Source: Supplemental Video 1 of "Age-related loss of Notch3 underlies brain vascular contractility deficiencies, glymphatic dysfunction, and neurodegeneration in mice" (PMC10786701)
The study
The authors ask how ageing and loss of the receptor Notch3 affect the smooth muscle cells and pericytes of brain vessels, and what follows for blood flow, fluid movement around vessels and the brain tissue. They compare Notch3-null mice with control littermates.

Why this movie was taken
It is one of two live recordings used to compare fluid flow along brain vessels in the two genotypes. Green fluorescent 1 µm beads were infused into the cisterna magna of an anaesthetised mouse (about 6 months old in the matching figure) and filmed through thinned skull with a spinning-disk microscope, 20x water objective. Blue is most likely the vessel wall, labelled by a non-blocking PECAM-1 antibody (DyLight-650); green is the beads. Single panel. The caption does not give the genotype; control is likely but unsure. The printed clock runs from 0 to 1200 s over 77 frames (about 16 s apart if evenly spaced). Scale bar 50 µm.

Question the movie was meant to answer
Where are the beads relative to the labelled vessel, how many are there, and do they move, and how?

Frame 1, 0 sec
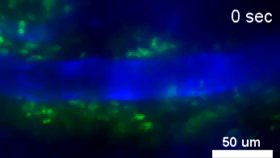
A surface brain vessel about 35 µm across, by the scale bar, runs through the field, its endothelial lining probably marked by the PECAM-1 antibody. The label cannot say whether it is an artery or a vein. If it is an artery, unlabelled smooth muscle wraps the endothelium, and outside that lies a perivascular space filled with cerebrospinal fluid (CSF). In other mouse studies, CSF from the cisterna magna enters such spaces and carries microspheres along pial arteries, oscillating with each heartbeat and drifting forward overall (PMC6242982). Wall motion, pressure gradients and the infusion itself may all contribute. Because Notch3 maintains mural cells, its loss could alter wall movement or the shape of this space, and the beads test whether transport changes.

Beads have already reached this segment. They lie in bands along both flanks, mostly within 20–25 µm of the wall but up to about 40 µm away beside a branch-like labelled patch at the upper left, and largely spare the vessel's interior, which fits a perivascular location rather than blood. The few over the labelled wall probably sit above or below it. Dozens of spots and merged clumps are present, unevenly spaced, with blurred signal suggesting more out of focus. Clumping may mean that some beads are trapped or adherent, but one frame cannot show whether they are moving.

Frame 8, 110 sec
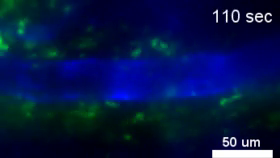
Fluid around the vessel is carrying many of the beads, and the slower ones already drift rightward. Over the vessel's left end, one bead advances about 22 µm between 47 and 110 s (0.35 µm/s) in near-equal steps, and another beyond the branch-like patch probably moves about 19 µm the same way from 63 to 110 s. Most lower-flank views also match the next best when shifted rightward by roughly 10 µm.

Most spots in both flanking bands vanish or appear elsewhere between frames, yet the endothelial outline holds its place and its roughly 35 µm width, so tissue drift or slow dilation does not explain the turnover. Diffusion should shift a 1 µm bead only a few micrometres in 16 s, so flow is the likelier cause. Faster beads stay unresolved: at the roughly 16–19 µm/s reported around pial arteries (PMC6242982, PMC7979157), one would cross this field between frames, and heartbeat oscillation is undersampled.

Other spots recur in place and are probably adherent or trapped: a pair beside the branch-like patch, a fainter spot on the lower wall, a dim lower-left patch and the core of the upper-flank cluster. Oblique streaks over the vessel's right half at 31–63 s suggest that some fluid also crosses its face. Bead numbers show no clear trend so far.

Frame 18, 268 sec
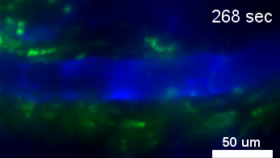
CSF flow keeps carrying beads rightward along both sides of the vessel. On the lower flank, a streak about 30 µm long at 142 s becomes a compact spot as its steps shrink from about 35 to 11 µm by 205 s (2.2 to 0.7 µm/s), if it is the same group. On the upper flank, a clump beside the branch-like patch moves about 8 then 14 µm between 189 and 221 s.

Several signals stretch into 15–30 µm streaks parallel to the wall, as on both flanks at 268 s, and are absent or replaced in the next views. Because the lower-flank streak shortens as its steps shrink, most of its length is probably forward drift during a long exposure. At speeds reported elsewhere, one heartbeat would shift a bead only a few micrometres, so back-and-forth motion could add little.

Fluid also crosses the vessel's face toward its right: what looks like one bead moves from over the vessel to the lower flank between 189 and 221 s.

The pair beside the branch-like patch holds position, as adherent beads would. The upper-flank cluster changes shape while its core stays, fitting a trapped core that passing beads join. Beads below the vessel reach about 35 µm from the wall. Vessel width shows no visible change, so slow dilation or constriction is unlikely to drive this movement.

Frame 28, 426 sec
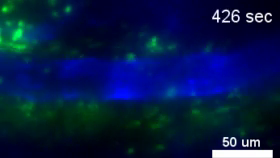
Perivascular fluid still moves beads along the vessel, but more are now being retained and some travel slowly. Axial streaks come and go on the upper flank, as at 300 and 347 s. Beside the branch-like patch, the stationary pair gains a larger, brighter clump at 363 s, which persists to 426 s. Passing beads have probably stuck there; in other work flow is slow inside arterial branch points (PMC6242982), though whether this patch is a branch is unknown. A sudden, lasting gain at one spot argues against a change in focus.

Over the vessel's upper face, what looks like one bead advances rightward about 37 µm between 300 and 363 s, roughly 0.6 µm/s, then stops and holds. It probably lies just above the wall, in slow fluid near a surface, and then adhered; blood would have swept it away.

Drift is rightward on the lower flank too: one bead moves about 31 µm between 363 and 426 s (0.5 µm/s) as it edges from about 34 to 40 µm below the vessel, while a neighbour beside it creeps only about 6 µm. The fastest beads cannot be followed at this sampling. The vessel's steady width still argues against slow dilation.

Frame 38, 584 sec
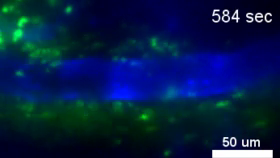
Perivascular fluid carries beads rightward along the vessel at unequal speeds. On the upper flank, two streaks at 458 s advance about 26–29 µm by 474 s, and both can be followed further: one continues in steps of 20–23 µm to 505 s (about 1.5 µm/s), the other by nearly 40 µm at 489 s. Repeated similar steps make bead swapping unlikely. Their length is probably mostly forward drift during exposure, since a heartbeat at flow speeds reported elsewhere would move a bead only a few micrometres.

Over the vessel's left end, one spot advances about 11 µm in each of two steps from 537 s (0.7 µm/s), while a neighbour creeps nearer 0.2 µm/s or less. Such unequal speeds fit a flow that slows toward a surface. Toward the right, long oblique streaks over the vessel's face at 521–537 s run into the lower flank, so some fluid crosses the vessel.

Retention also grows. A bead settles at the vessel's upper edge by 474 s and holds to 584 s, and a second spot beside the branch-like patch brightens by 553 s and remains, probably through added beads. By 584 s many separate beads crowd between that patch and the wall, but whether they are trapped is unknown. Vessel width remains steady.

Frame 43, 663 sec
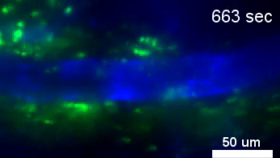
Perivascular fluid now shows its clearest net drift yet, rightward on both sides of the vessel. On the lower flank, a bright, compact group of beads appears at 632 s, advances about 20 µm by 647 s and another 40 µm by 663 s, roughly 1–3 µm/s if it is one clump. An upper-flank group probably moves rightward at about 1 µm/s and reaches the stationary cluster by 663 s.

Over the vessel, fluid moves one bead about 29 µm in 79 s (0.4 µm/s), past a neighbour that stays fixed. Another bead slows from about 0.5 to 0.2 µm/s as it shifts from the upper edge over the vessel. These differences fit slower flow near surfaces, plus local adhesion.

Retention is partly reversible: the crowd below the branch-like patch, which I thought might be trapped, gives way to axial streaks, and one spot beside the patch splits, its outer part creeping away. Endothelial width stays steady, so these frames show drift without visible slow dilation; its driving force remains unresolved.

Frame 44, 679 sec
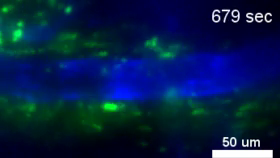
Perivascular fluid keeps drifting rightward on both flanks, now with several beads sharing similar speeds. If identities hold, the bright lower-flank clump moves about 23–27 µm in 16 s (roughly 1.5 µm/s), slower than its 40 µm step before. An upper-flank bead covers about 17 µm (1.1 µm/s). The group that had reached the upper cluster moves on by about 21 µm, leaving the cluster's upper part near its old place, so it seems to have passed the probable trapped core rather than joined it.

Fluid moves less farther out: beads about 35–40 µm below the vessel shift only 9–15 µm. Over the vessel, one bead advances about 6 µm past its fixed neighbour, and another creeps about 4 µm. This is the pattern expected if viscous drag slows fluid near tissue surfaces, though bead depth is unknown.

The pair beside the branch-like patch remains adherent. Vessel width is unchanged, so slow dilation is not needed; pulsation remains unresolved at this sampling.

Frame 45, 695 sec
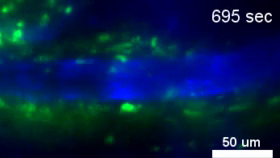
Perivascular fluid keeps drifting rightward, but the bright lower-flank clump is losing speed. It advances about 14 µm in this interval (0.9 µm/s), after steps of roughly 40 and 25 µm. An upper-flank bead meanwhile covers about 15 µm, close to its earlier pace, so a general fall in flow is unlikely. The clump has probably entered slower fluid, perhaps nearer a surface in depth, or is brushing against tissue; it has not stopped.

Fluid on the upper flank carries a streaked group about 24 µm if identities hold, and the beads just beyond the stationary cluster have left that spot. The cluster's upper part stays behind, supporting a trapped core with fluid passing around it.

Over the vessel, one bead creeps about 7 µm (0.4 µm/s) while its neighbour toward the left remains fixed, again fitting slow near-surface flow plus adhesion. The beads beside the branch-like patch also hold. Vessel width is unchanged.

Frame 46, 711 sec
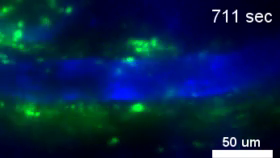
Perivascular fluid still drifts rightward, and the slowing is confined to the lower-flank clump and the outermost beads. The clump advances only about 8 µm (0.5 µm/s), its fourth successively shorter step, although its distance from the wall in this view has stayed near 5 µm since 663 s. A change in depth, or contact with tissue, is therefore likelier than sideways approach to the vessel. Beads farther below shift just 4–5 µm, against 9–15 µm at 679 s, as they edge outward.

Upper-flank flow keeps a usual pace: it brings the streaked group about 15 µm forward (1 µm/s), if it is the same group, against the stationary cluster. There it resolves into compact, brighter beads; whether they will stick is unknown.

A bright bead group also arrives at the long-standing lower-left patch, which has stayed in place since the start and now stands out about twice as strongly as at 632 s; how much will remain is unclear. Beads at the upper edge and over the vessel creep about 5–6 µm past a fixed neighbour, much as before. The adherent beads by the branch-like patch hold, and endothelial width is steady, so visible constriction does not explain the slowing.

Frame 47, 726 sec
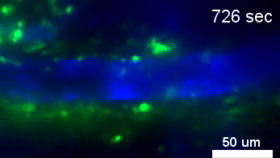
Perivascular fluid still drifts rightward, while the lower-flank clump keeps slowing on its own. It advances only about 5–6 µm (under 0.4 µm/s), its fifth successively shorter step, with a fainter bead or fragment just behind it. The upper-flank group meanwhile probably moves about 15 µm (1 µm/s), matching its previous step. Drag near a surface above or below it, or brushing against tissue, probably explains the clump, which keeps about the same distance from the wall in this view.

The upper-flank group has not stuck: it slides beneath the stationary cluster and packs into a brighter mass, leaving the upper core in place. Overlap in projection could mimic this packing.

The bright beads that reached the lower-left patch have moved off, yet the patch itself stays brighter than at 632 s, so it has probably kept some beads. Near the left end, fluid draws beads into fresh axial streaks along the upper wall, so faster motion persists there. The bead at the vessel's upper edge creeps about 5 µm and another over the vessel 2–3 µm, past a fixed neighbour. Beads beside the branch-like patch remain adherent, and vessel width is unchanged.

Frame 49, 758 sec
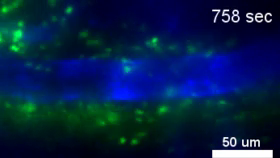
Perivascular fluid keeps drifting rightward on both flanks, and the lower-flank clump's slowing has ended. It advances about 8 µm in each of two steps (0.5 µm/s), so the run of ever-shorter steps at 726 s did not lead to arrest. It dims while separate beads trail it at similar speed, so it may have shed beads, though defocus could also dim it.

Fluid carries the upper-flank group beyond the stationary cluster, about 17 then 9 µm, as it grows fainter and spreads. The core stays behind, so the packing at 726 s was transient crowding or overlap. New upper-flank beads probably move about 12 µm in the last step.

At the vessel's upper edge, a creeping bead seems to shift back 3–4 µm, then perhaps inward over the wall beside another bead. If it is the same bead, slow flow there is not strictly one-way.

Below the branch-like patch a bright spot appears beside the adherent pair; whether it sticks is unknown. Vessel width is unchanged.

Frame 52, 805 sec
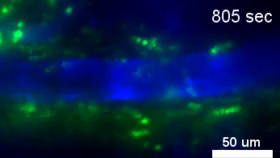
Perivascular fluid picks up speed around the lower-flank clump. If identity holds, it advances about 8, 14, then 30 µm (0.5 to 1.9 µm/s), while its distance from the endothelial edge grows from roughly 8 to 15 µm. Leaving slow fluid near the wall may contribute, but the same clump covered 30–40 µm per step at 647–679 s when only about 5 µm from the wall, so its distance in this view does not set its speed. A change in depth, release from contact with tissue or fluctuating flow could explain it. The clump lengthens into a streak of about 23 µm, as faster forward motion during exposure would produce. Beads farther below the vessel keep to about 5–8 µm per step, so flow has not risen everywhere.

Over the vessel's right half, oblique streaks at 790 and 805 s run toward the lower flank, so some fluid crosses its face. The bright spot below the branch-like patch did not stick: it is gone by 774 s and passing streaks follow, while the adherent beads remain. On the upper flank, a row of beads lies against the trapped cluster by 805 s, perhaps only temporarily.

Of the two beads at the vessel's upper edge, one holds while the other creeps rightward 4–5 µm per step and dims. Vessel width stays unchanged.

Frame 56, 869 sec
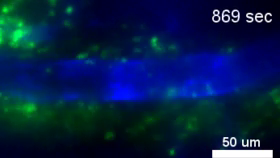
Perivascular fluid delivers a crowd of beads to the branch-like patch, where they build up rather than pass. They arrive between 821 and 837 s, packing around the adherent pair, and remain at 869 s. Nearby fixed beads stay sharp, so a focus change alone is unlikely. Slow branch flow or bead-to-bead sticking could hold them, but earlier crowds here cleared.

Flow elsewhere still carries beads rightward. The lower-flank clump covers about 40 µm (2.4 µm/s) by 821 s, then leaves the field. Farther below the vessel, another bead slows from about 6 to 1–2 µm per step as it edges outward, as drag near an outer boundary would produce. Along the upper wall, one bead probably speeds up from 12 to 21 µm per step, so slowing is not general.

The row beside the trapped cluster gives way to a compact, stationary core; whether some beads joined it is unclear. The bead at the vessel's far upper edge slows almost to a stop. Vessel width is unchanged.

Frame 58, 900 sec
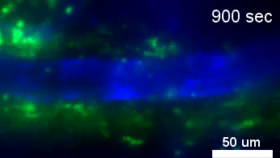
Perivascular fluid now redistributes the crowd beside the branch-like patch, so the build-up at 869 s is only partly retained. The adherent core stays, but beads on its far side thin out while a bright mass and blurred, streaky signal spread toward the vessel wall by 900 s. Fluid probably shears loose beads off the sticky core, though newly arriving beads could add to the mass.

Rightward drift continues. Upper-flank beads probably advance 17–19 µm by 884 s, and by 900 s a row again lies under the trapped cluster. Well below the vessel, roughly 30 µm from the wall, a bead or small clump moves about 12 then 7 µm (0.8 to 0.5 µm/s), stretching into a 16 µm streak. One still farther out creeps only 1–3 µm per step, again fitting drag near an outer boundary.

Two beads at or over the vessel stay fixed, while one near its lower right edge disappears by 884 s, carried off or out of focus. Vessel width is unchanged.

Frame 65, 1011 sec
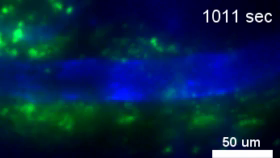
Perivascular fluid clears the loose beads beside the branch-like patch, then brings more, so retention there remains confined to a small adherent core. The bright mass near the wall is gone by 916 s, replaced by axial streaks farther right, which supports shear off the sticky core. New beads gather from 995 s and look compact by 1011 s; whether they stick is unknown.

The trapped upper-flank cluster repeats this cycle: passing beads swell it at 948 s, but mostly its core remains by 995 s. Retention does build at the lower-left clump, about 7 µm from the wall. It has held its place since 0 s and now stands out about five times as strongly, while streaks pass it. Other fixed spots along the lower wall have not brightened, so a focus change alone is unlikely; the clump has probably gathered beads.

Drift stays rightward. About 35 µm below the vessel, one bead's steps shrink from roughly 13 to 6 to 4 µm by 948 s as it edges outward, while its follower keeps about 4 µm per step. Drag near an outer boundary again fits. Vessel width is unchanged.

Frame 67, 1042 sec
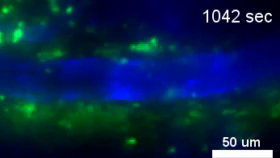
Perivascular fluid sweeps away most of the loose beads that had gathered below the branch-like patch, so that crowd did not stick. By 1027 s axial streaks up to about 60 µm long run from it along the upper wall, among the longest so far. They could be fast motion during exposure or several shorter tracks in line. By 1042 s a bright mass about 20–25 µm long packs against the trapped upper-flank cluster, probably beads from this burst. Earlier packing there was temporary.

Lower-flank flow is brisk too. If identities hold, one clump advances about 24 then 31 µm (1.5–2 µm/s), and another ahead of it about 35 then 25 µm. A bead edging outward from about 29 to 34 µm below the wall covers 18 µm in the last step, while beads farther out move only 1–4 µm per step, as drag near an outer boundary would produce.

The adherent core, the lower-left clump and a bead over the vessel stay fixed. Vessel width is unchanged.

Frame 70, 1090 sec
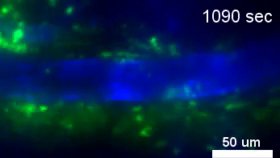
Perivascular fluid carries the burst of beads past the trapped upper-flank cluster, so the packing at 1042 s was again temporary. By 1058 s only the small core remains, with faint, spread signal beyond it. A streaked group behind it probably advances about 20–23 then 14–16 µm and lies along the upper wall by 1090 s.

Some of this fluid seems to cross the vessel. Broad, faint signal spreads obliquely over its right half at 1074 s, from the upper flank toward the lower wall, and by 1090 s spots collect over that wall. Beads passing above or below the vessel from one flank to the other would explain both.

On the lower flank, flow apparently slides one bead past the adherent left-hand clump. The bead moves about 8 µm, merges with the clump at 1074 s, and a bright spot emerges beyond it by 1090 s. If they are the same bead, contact or overlap did not capture it, though the clump could instead have shed a bead.

A new crowd gathers below the branch-like patch by 1090 s; earlier ones mostly cleared. Farther out, beads move only 0–3 µm per step, fitting drag near a boundary. Vessel width is unchanged.

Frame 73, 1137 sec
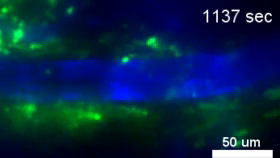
Perivascular fluid clears most of the loose beads seen at 1090 s but adds to a site at the vessel's upper edge. A dimmer bead has been fixed there since about 474 s; at 1106 s, after the streaked group passes, the site becomes several times brighter and stays bright through 1137 s. A passing bead or small clump has probably lodged on or beside the adherent one, although 31 s is short and earlier pauses here ended.

Below the branch-like patch, the crowd thins by 1106 s as an axial streak of about 30 µm extends rightward; fewer beads follow. The trapped upper-flank cluster swells again by 1137 s, probably with passing beads.

On the lower flank, the bead beyond the adherent left-hand clump is swept off by 1106 s while the clump stays. A streak then passes the clump at 1121 s, and a bright group about 50–60 µm farther on at 1137 s may be the same beads (over 3 µm/s), unless new ones arrived. Most spots over the lower wall toward the right also leave by 1106 s, when a bright group lies just below that wall, as continued crossing would produce. Vessel width is unchanged.

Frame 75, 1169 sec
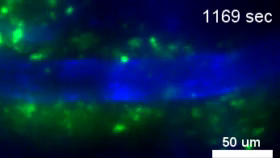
Perivascular fluid carries the bright lower-flank group outward as well as rightward, and the group slows as it goes. If identity holds, it moves about 13 then 7 µm (0.8 to 0.5 µm/s), while its distance from the endothelial edge grows from roughly 13 to 23 µm. It also compacts from a streak, as slower motion during exposure would produce. Drag near an outer boundary again fits, although a change in depth is possible. Below the vessel's right end, several beads still drift rightward about 4–8 µm per step.

The bead at the vessel's upper edge moves less than 1 µm through 1169 s and loses its neighbouring tail, so adhesion is now more likely. The trapped upper-flank cluster shrinks to its narrow core by 1153 s, so the swelling at 1137 s was again temporary. Below the branch-like patch, a short bead group lies along the upper wall and probably advances about 8 µm by 1169 s.

The adherent beads beside that patch and the lower-left clump hold. Vessel width is unchanged.

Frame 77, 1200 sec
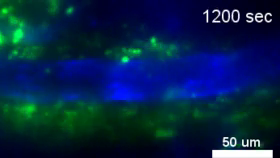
Perivascular fluid speeds the lower-flank group up again, so drag near an outer boundary was not enough to explain its slowing at 1169 s. If identity holds, the group advances about 17 then 21 µm (1.1 to 1.3 µm/s), stretching into a streak of about 15 µm, although it still edges outward, to about 26 µm from the wall. A change in depth or fluctuating flow may explain both phases; its dimming at 1200 s would fit a shift out of focus.

On the upper flank, flow probably carries the group below the branch-like patch about 29 µm by 1185 s. By 1200 s a fresh row lies behind the trapped cluster, and new beads crowd below the patch. Over the vessel's right half, two steep streaks appear at 1185 s and are gone by 1200 s, as beads crossing its face would produce.

The bright addition at the vessel's upper edge has now held for over 90 s, supporting adhesion, and the cluster core also stays. The recording ends with net rightward drift on both flanks, an adherent population larger than at the start and steady vessel width. The driving force and any Notch3 effect remain untested by this movie alone.

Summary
Cerebrospinal fluid outside the endothelium carries beads rightward along both flanks of a surface vessel, while tissue or matrix holds back a growing few. Beads are already in place at 0 s. Slow beads drift rightward from the first minutes (47–110 s), and followable beads throughout mostly move at 0.3–2.5 µm/s, well below the 16–19 µm/s averages reported around pial arteries (PMC6242982, PMC7979157). Longer streaks go with longer net steps, so streaks mainly record forward drift during exposure.

Fluid moves beads unevenly. The lower-flank clump slows by 726 s and speeds up by 821 s, but its distance from the wall does not predict its speed, so depth, contact with tissue or fluctuating flow must matter. Some outer beads creep. Toward the right, oblique streaks recur over the vessel (189–221, 521–537, 790–805, 1185 s), so some fluid crosses its face, probably from the upper to the lower flank.

Crowds gather and clear at the branch-like patch and upper cluster (869–1153 s), leaving small, probably adherent cores. The endothelial tube keeps its roughly 35 µm width, so visible slow dilation need not drive transport. Heartbeat-scale motion is unresolved.

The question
The movie answers this partly. Beads lie mainly along both flanks, from the wall to about 40 µm away, with few over the vessel's left half and more over its right. This supports a perivascular location, but without depth or an outer-boundary marker, neighbouring subarachnoid space remains possible. Dozens are visible at a time; clumps and blur prevent an exact count, but detected spots rise by roughly a fifth and signal on both flanks about 1.6-fold, part of it retained beads. Many move rightward, best seen at 458–505, 632–711 and 758–821 s. Others stay put, including the upper core and beads by the branch-like patch. Sampling every 16 s leaves identities uncertain and can miss the fastest beads. In the companion recording beads pass in separate bursts, leaving dotted trails that can exceed 100 µm in one view, with a few fixed spots; neither genotype is given, so the contrast cannot be assigned to Notch3.

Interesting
1. Tissue repeatedly retains beads at the same sites. The branch-like patch gains a lasting clump at 363 s, a bead over the vessel stops at 363 s, the upper edge holds one from 474 s and more from 1106 s, and the lower-left clump strengthens about fivefold. Microspheres also aggregate and adhere around pial arteries elsewhere (PMC6242982). Perivascular macrophages, leptomeningeal strands or bead aggregation could explain this. Retention is fairly certain, its cause unknown. Label macrophages (CD206) and collagen, and compare bead coatings.

2. Perivascular fluid moves unequally across its path and crosses the vessel's face at one place. This could reflect surfaces at different depths, or linked spaces above and below the vessel. Confidence is moderate. Fast volumetric particle tracking with a labelled outer boundary would test it.

3. Fluid delivers beads in bursts, as at 821–837 and 1027–1042 s, without visible vessel widening. Flow could fluctuate with breathing, infusion or small wall movements, or upstream clumps could simply break loose. Confidence is low. Imaging at tens of frames per second with ECG, respiration, infusion pressure and vessel diameter recorded would separate these.

